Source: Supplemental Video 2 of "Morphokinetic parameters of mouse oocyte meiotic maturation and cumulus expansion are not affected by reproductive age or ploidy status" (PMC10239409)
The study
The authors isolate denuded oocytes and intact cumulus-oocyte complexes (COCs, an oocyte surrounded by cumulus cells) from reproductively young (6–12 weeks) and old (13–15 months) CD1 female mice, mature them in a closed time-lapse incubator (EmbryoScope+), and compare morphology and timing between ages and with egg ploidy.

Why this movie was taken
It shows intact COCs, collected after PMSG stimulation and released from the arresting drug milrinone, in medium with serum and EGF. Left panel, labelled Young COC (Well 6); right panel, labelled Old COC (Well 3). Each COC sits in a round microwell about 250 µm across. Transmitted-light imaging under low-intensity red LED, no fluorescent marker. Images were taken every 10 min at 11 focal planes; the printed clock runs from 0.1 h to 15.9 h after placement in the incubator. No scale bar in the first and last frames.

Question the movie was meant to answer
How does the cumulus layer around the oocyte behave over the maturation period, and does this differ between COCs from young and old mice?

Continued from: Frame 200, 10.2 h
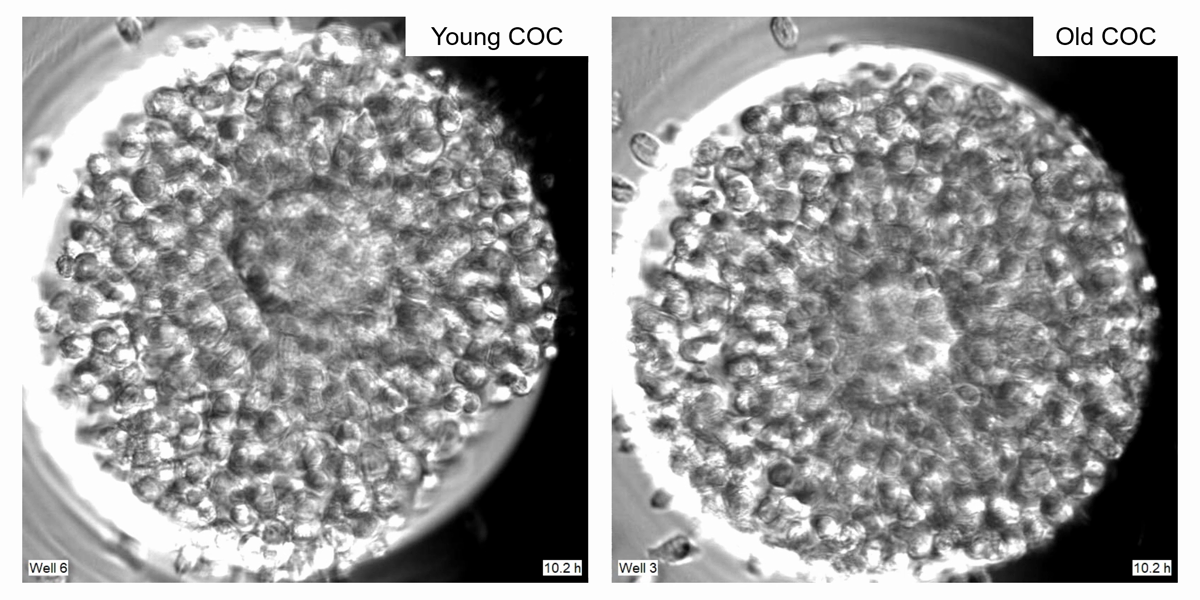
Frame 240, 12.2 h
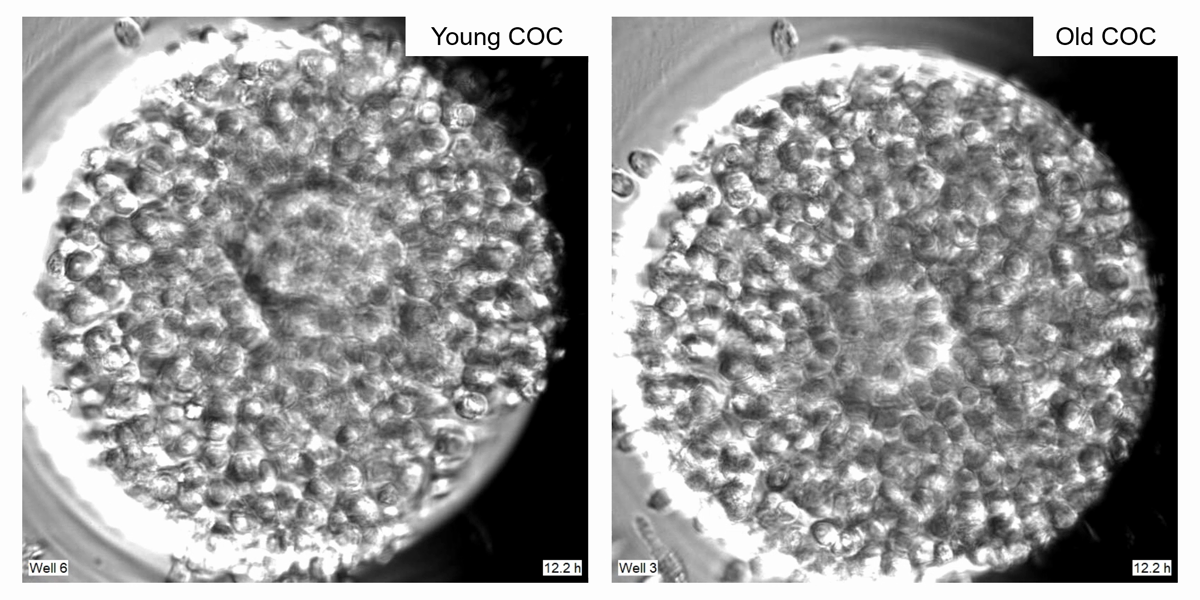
The cumulus of both complexes now fills its well almost everywhere, while its cells continue to round up around the oocyte. The old layer meets the wall nearly all round and barely moves, but the young flank that still faces open medium has crept another 5 µm or so. Expansion has therefore slowed without stopping, and the still edges elsewhere reflect the walls at least in part. In mouse complexes, *Has2* expression and hyaluronan output usually fall by about this stage, which would fit the slower creep.

Over the young oocyte, beaded cells have gradually replaced fine streaking, and the old oocyte's visible area has dimmed beneath similar cells. Corona cells may be retracting from the zona, yet the young complex's orderly row still borders its oocyte, so detachment is incomplete there at least. Neither age is clearly ahead.

A round body at the old oocyte's edge, visible before this interval and sharper now, is only about 12 µm across and matches neighbouring cumulus cells, so it is more likely an overlying cell than a polar body.

A few young peripheral cells have turned lumpy since about 11.1 h, possibly blebbing or merely overlapping. Shed cells outside the old well still crawl, one stretching along the rim.

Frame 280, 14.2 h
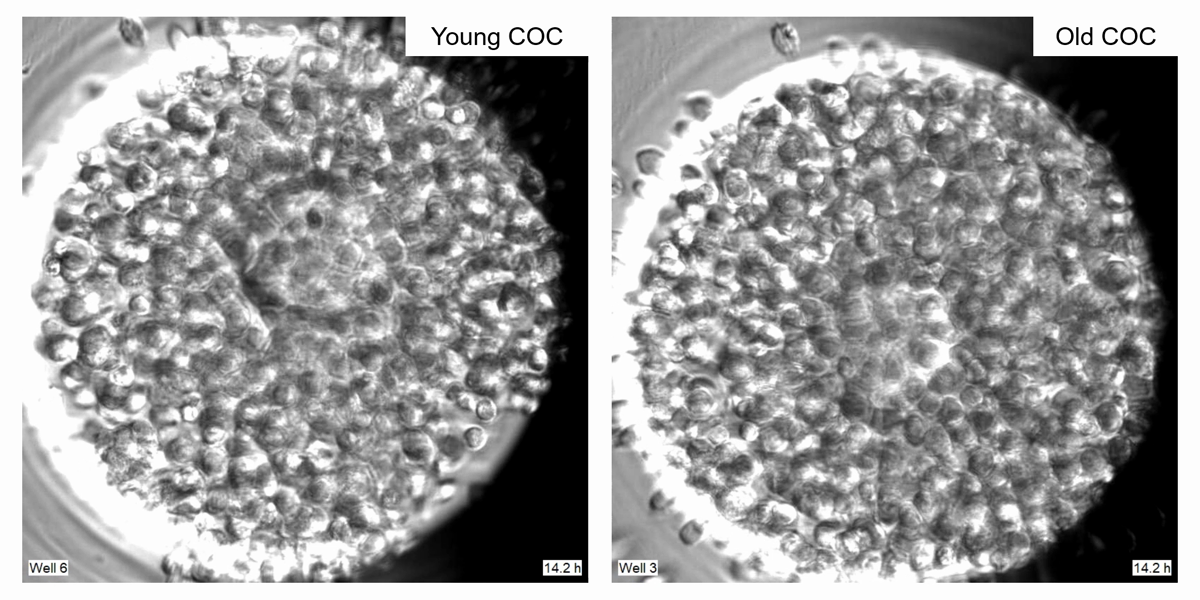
The cumulus of both complexes is still creeping outward, now very slowly, while cells over the oocytes become more distinct. Along the upper side of the old complex, round cells have gradually appeared at and over the well wall since about 13.5 h, and a few beads have separated from the young flank facing open medium, whose continuous edge has moved only a few micrometres. Slow matrix swelling could push them out, but cells crawling up the wall are also possible.

Over the young oocyte, blurred beads have resolved into rounded cells with clear borders, as expected if inner cells are rounding and separating, though focus may contribute. The orderly corona row still stands, so release from the zona remains incomplete. A small dark spot there, faint from about 13.7 h, is probably an overlying cell rather than a returning nucleolus. No polar body is recognisable in the old oocyte, and the young oocyte's probable one is no longer resolved.

The lumpy young peripheral cells have become persistently granular, which suggests membrane blebbing. In expanding mouse complexes, blebbing accompanies the migratory behaviour of cumulus cells (PMC10652338), so active cells are as likely an explanation as early death in a small subset.

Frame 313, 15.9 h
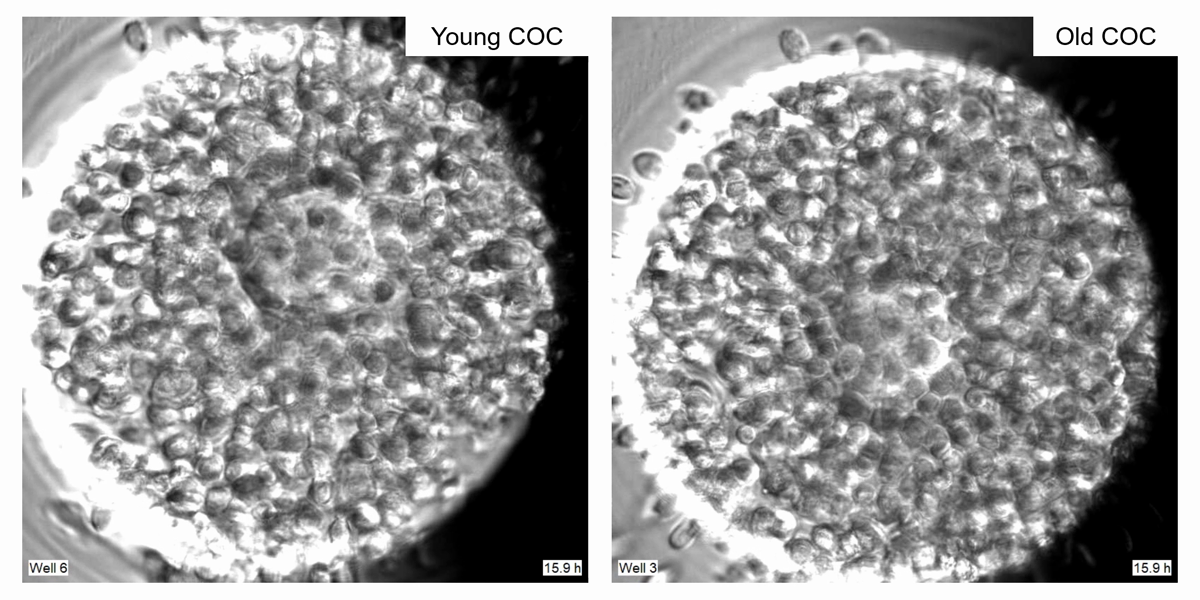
The cumulus of both complexes ends the movie expanded to the limits of its well, now changing mainly by small rearrangements inside the layer. Cells in both drift only about 1–2 µm over the last 1.7 h, slightly more in the young complex, where beads along the flank facing open medium shift and partly fill that margin. The straight border beside the young oocyte dims toward 15.9 h but is still partly there. No jump of the whole layer accompanies this, so the corona row may be loosening locally, although overlying cells could also hide it.

The young oocyte's round outline has cleared gradually, probably as overlying cells part. A dark round body at its edge has sharpened, but it is cumulus-cell sized and lies on the other side from the earlier lens, so it is probably an overlying cell. The old complex keeps rounded cells over its oocyte, while shed cells gather and shift outside its wall.

One granular young peripheral cell looks smooth by the end, which fits reversible blebbing better than death. Both ages achieved similar expansion here, but confinement and one pair limit the comparison.

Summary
Cumulus cells support the oocyte through transzonal projections and, when stimulated by EGF-type signals, normally secrete hyaluronan that serum proteins crosslink into an expanding matrix. At 0.1 h, both complexes were compact, roughly 160 µm across, and each oocyte showed a nucleolus. The old oocyte's was lost between 0.6 and 0.8 h and the young one's between 0.9 and 1.2 h, matching denuded oocytes from the same study, so both probably resumed meiosis after milrinone release.

Between 0.8 and 2.7 h, outer cells spread across the well floor, more widely around the old complex. From about 2.5–3.6 h, both layers swelled gradually from the outside in: rim cells became separate beads by 4.5 h, while the inner corona stayed radially streaked. By 6.7–6.9 h, both had about doubled in area and the walls were limiting spread.

A flattened body about 35 µm long stood at one pole of the young oocyte by 8.0 h, probably its first polar body; none was recognisable in the old oocyte, which cumulus covered. Loosening reached the oocyte's surroundings by about 10 h. Outward movement continued, ever more slowly, wherever room remained. By 15.9 h, both complexes nearly filled their roughly 250 µm wells. The timing and even spacing fit hyaluronan accumulation, but the matrix was not visible.

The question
The movie partly answers the question. It shows clearly that the cumulus layer expands gradually from a compact sheath into a loose mass of rounded cells at both ages: compare 0.1, 3.6–3.7, 6.7–6.9, 10.2 and 15.9 h. For this pair, expansion was similar in timing and final extent. The old mass was the larger until the young one caught up by about 6.8 h: between 3.6 and 6.9 h the average radius grew by about 8 µm/h in the young complex and 6–7 µm/h in the old. The old complex's wider early shedding did not prevent full expansion.

It cannot establish whether age matters generally. There is one complex per age, their starting shapes differ, and wall confinement from about 7 h could hide a difference in later speed or final size. A larger study of mouse complexes in the same type of incubator found slower expansion at 5–8 h and a later peak, at 9–12 h, in old ones (PMC10652338); the small difference here points the same way early on but proves nothing.

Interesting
1. Cumulus cells spread over the floor before the layer expanded, more around the old complex. This could mean looser peripheral adhesion, or just isolation damage, since the old complex began with ragged clumps. I am confident of the early spread, but unsure of its cause. Tracking labelled cells in many complexes, with and without hyaluronan synthesis inhibited, would separate crawling from matrix expansion.

2. Corona cells kept radial order long after outer cells separated, and a row beside the young oocyte persisted beyond 14 h, well after its probable polar body appeared. Projections may withdraw late and unevenly around the oocyte. The delay is clear, but continued coupling is a guess. Imaging actin-labelled projections and measuring dye transfer through gap junctions, with DNA labelled to time meiosis, would test it.

3. The one young flank with open medium beside it kept advancing, at about 6 µm/h before 7 h and about 2 µm/h after 10 h, while edges at the wall stood still. Expansion therefore slowed but did not stop when the wells filled. The slowing is fairly certain in this complex; falling hyaluronan synthesis as its cause is a guess. Repeating the movie in wider wells, with hyaluronan labelled, would show the true end point and whether age changes it.

